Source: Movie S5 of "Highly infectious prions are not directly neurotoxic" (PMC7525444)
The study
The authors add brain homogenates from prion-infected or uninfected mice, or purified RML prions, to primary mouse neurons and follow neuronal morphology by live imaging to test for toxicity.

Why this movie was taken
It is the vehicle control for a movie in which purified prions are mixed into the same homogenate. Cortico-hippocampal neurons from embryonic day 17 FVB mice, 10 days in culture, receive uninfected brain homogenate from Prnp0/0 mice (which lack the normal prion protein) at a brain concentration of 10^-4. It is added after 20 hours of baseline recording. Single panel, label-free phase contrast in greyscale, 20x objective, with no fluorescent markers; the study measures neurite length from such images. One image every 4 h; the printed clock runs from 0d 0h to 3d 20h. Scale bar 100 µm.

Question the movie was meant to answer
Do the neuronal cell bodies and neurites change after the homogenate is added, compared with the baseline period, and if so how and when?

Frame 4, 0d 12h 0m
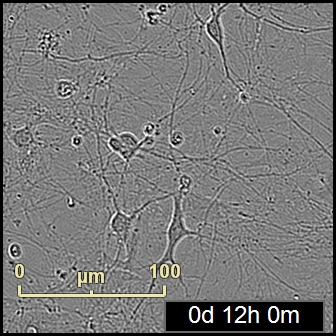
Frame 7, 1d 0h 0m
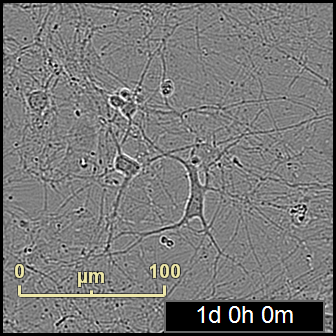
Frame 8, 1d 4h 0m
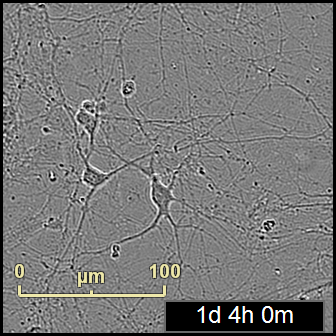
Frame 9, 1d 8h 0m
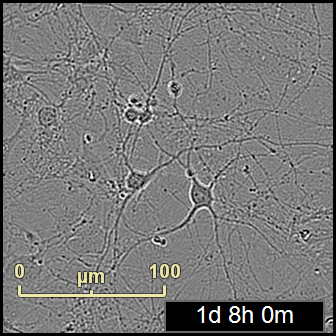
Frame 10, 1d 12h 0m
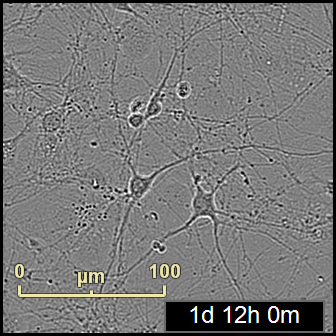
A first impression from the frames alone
The network slide is an excursion with partial return, not a one-way drift. Seen, by eye: the comma-shaped mark, the granular cell and a broad neuron at the far left keep roughly constant spacing, so they can serve as dish references. Against them the polygonal neuron climbs toward the upper left until about 2d 8h (frame 15), then drifts back by roughly 20 µm by 3d 20h. The multipolar neuron moves slightly left, then about 15 µm right, ending within several µm of its 0d 8h place. The doublet also goes left and returns right. The notes describe the slide as stopping. Inference: a tensioned sheet that is pulled, then relaxes or is pulled back from the other side, would behave this way. A treatment-driven contraction followed by recovery is also possible, because baseline is too short to exclude it.

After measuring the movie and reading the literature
Some neurons slide, then partly swing back
Measured against marks fixed in the dish, two of five tracked features of this control culture (both neurons) slid about 20–48 µm and came back 14–23 µm, while two others did not come back and one reversed only sideways; the cause is untested.

What could not be tested comes first: force, focus height and an untreated well are unavailable, and S4, the sister movie, has no usable plate mark. Mechanism below is therefore inference.

The first reader judged by eye that parts of this network slide and partly return. The dish supplies a ruler. The comma mark, a speck, a scratch and the granular cell hold their spacing to about one pixel, and automatic registration independent of the comma agrees in 24 of 24 frames. The movement is not stage drift.

Of five elements tracked, two return. The polygonal neuron moves 20 µm left and 37 µm up from 20 h to 2d 8h and comes back 23 µm. The multipolar neuron moves about 24 µm left and returns 14–18 µm. A debris pair reverses only sideways, the crossing climbs 25 µm and essentially stays, and the doublet splits and ends about 51 µm away. Against a random walk only the polygonal return stands out (P = 0.015; multipolar 0.075). The two neurons' steps correlate weakly (0.33 in x, −0.03 in y), so a single sheet recoiling is not supported.

Treatment is not needed but not excluded. The multipolar neuron does not speed up after addition; the polygonal one does (1.08 to 1.78 µm/h manually, 1.54 to 1.71 automatically), from only three baseline steps. A spindle cell moved about 36 µm within baseline. Elsewhere, 1 of 1 neuron tracked in S2 goes out about 20 µm and is back within 5 µm at frame 19 before moving off again, whereas 0 of 3 somata in S6 and 0 of 4 in S3 move more than 3 µm (S3 is aligned largely on itself).

One surprise: x-steps of the S2 neuron and the S5 multipolar neuron match (r = 0.76, automatic 0.70; best other shift 0.31–0.41), in three segments. Against it: one pair, chosen afterwards; the polygonal neuron and debris do not match distinctly; S4 gave nothing clear; y shows no match, though y is poorly measured. A disturbance common to wells is possible; I put it at about 30%.

The paper measures neurite length and does not mention soma movement. Movement of neurons by neurite tension against adhesion is known (PMC3904852), and cortical somata cluster until about 15 days (PMC6783273). What remains new is modest: a dish-referenced excursion with partial return in two of five elements. The next test is to register every well on dish marks and track all somata.

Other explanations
Shares below are exclusive and sum to 100% with the best explanation's 50%.

1. Registration or stage error, 3%: several marks and the granular cell agree to about 1 px.

2. One coherent tensioned sheet pulled and relaxing, 10%. For: both neurons and the debris reverse in x near frames 15–16; debris–multipolar x r = 0.64 and debris–polygonal 0.47. Against: polygonal–multipolar steps correlate 0.33 in x and −0.03 in y; crossing and doublet do not return in y.

3. Treatment-driven contraction with recovery, 8%. For: the polygonal neuron moves faster after addition (manual 1.08 to 1.78 µm/h; automatic 1.54 to 1.71), with a rise already between frames 6 and 7. Against: the multipolar neuron does not speed up (1.27, then 0.99 and 1.10); a spindle cell moved about 36 µm within baseline (positions by eye in a check, distance); S6 somata stay put after a Prnp+/+ homogenate with prions. Baseline is three tracked steps and there is no untreated movie, so not excluded.

4. Independent active migration of each cell, 22%: fits the polygonal y path, the doublet split and the spindle cell; fits poorly the fixed-shape debris reversing in x.

5. Optical shift of a raised mesh with refocusing, 7%: would correlate across wells; more than 10 µm without visible defocus seems hard (inference, focus not measured).

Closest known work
Nearest opened: PMC3904852 (passages read). Locust ganglion neurons: tension along neurites moves cells when net force exceeds adhesion, to a new equilibrium. Same: displacement by unequal neurite pull. Left as new: mammalian neurons in an 84 h record fixed to dish marks, with reversal in 2 of 5 tracked elements.

PMC6783273 (passages read): rat cortical cultures cluster by migration until about 15 DIV. Same: cortical somata still move at this age. Differs: population statistics, no reversal in the passages read.

PMC2717249 (tried, not in the open collection): known only from its citation in PMC3904852.

PMC5478281 and PMC10999686 (search hits only, a check, not opened): axon tension and zippering; contractile bundled axons.

The searches returned no title or opening describing reversing soma excursions or synchrony between wells; they see titles and abstracts only.

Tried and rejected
Raw phase correlation locked onto frame-fixed structure. Masked registration to a running mean gave zero shift for S5 and apparently failed the same way for S4. Median stage offset of four movies is good only to about 10 px and at worst 19 px; used as a start with fixed pattern removed, it recovered the S5 comma to 1 px and reproduced the S2 registration. It failed for S4 even with multiple starts. S4 synchrony: r 0.08 and 0.46 with stage offsets, −0.06 and 0.28 with the best fit; best other shift 0.31–0.45; the left track also wanders, so this is a failed test, not a clean negative. Block flow: too few blocks; S5–S2 n = 7, r = 0.86 in x but 0.67 at another shift, not relied on. Stage-step coupling: r 0.19, 0.03 and 0.23, rejected. The label "200k" printed in a check is wrong: 60,000 permutations. Not run: further S2 and S1 cells for synchrony; focus height.

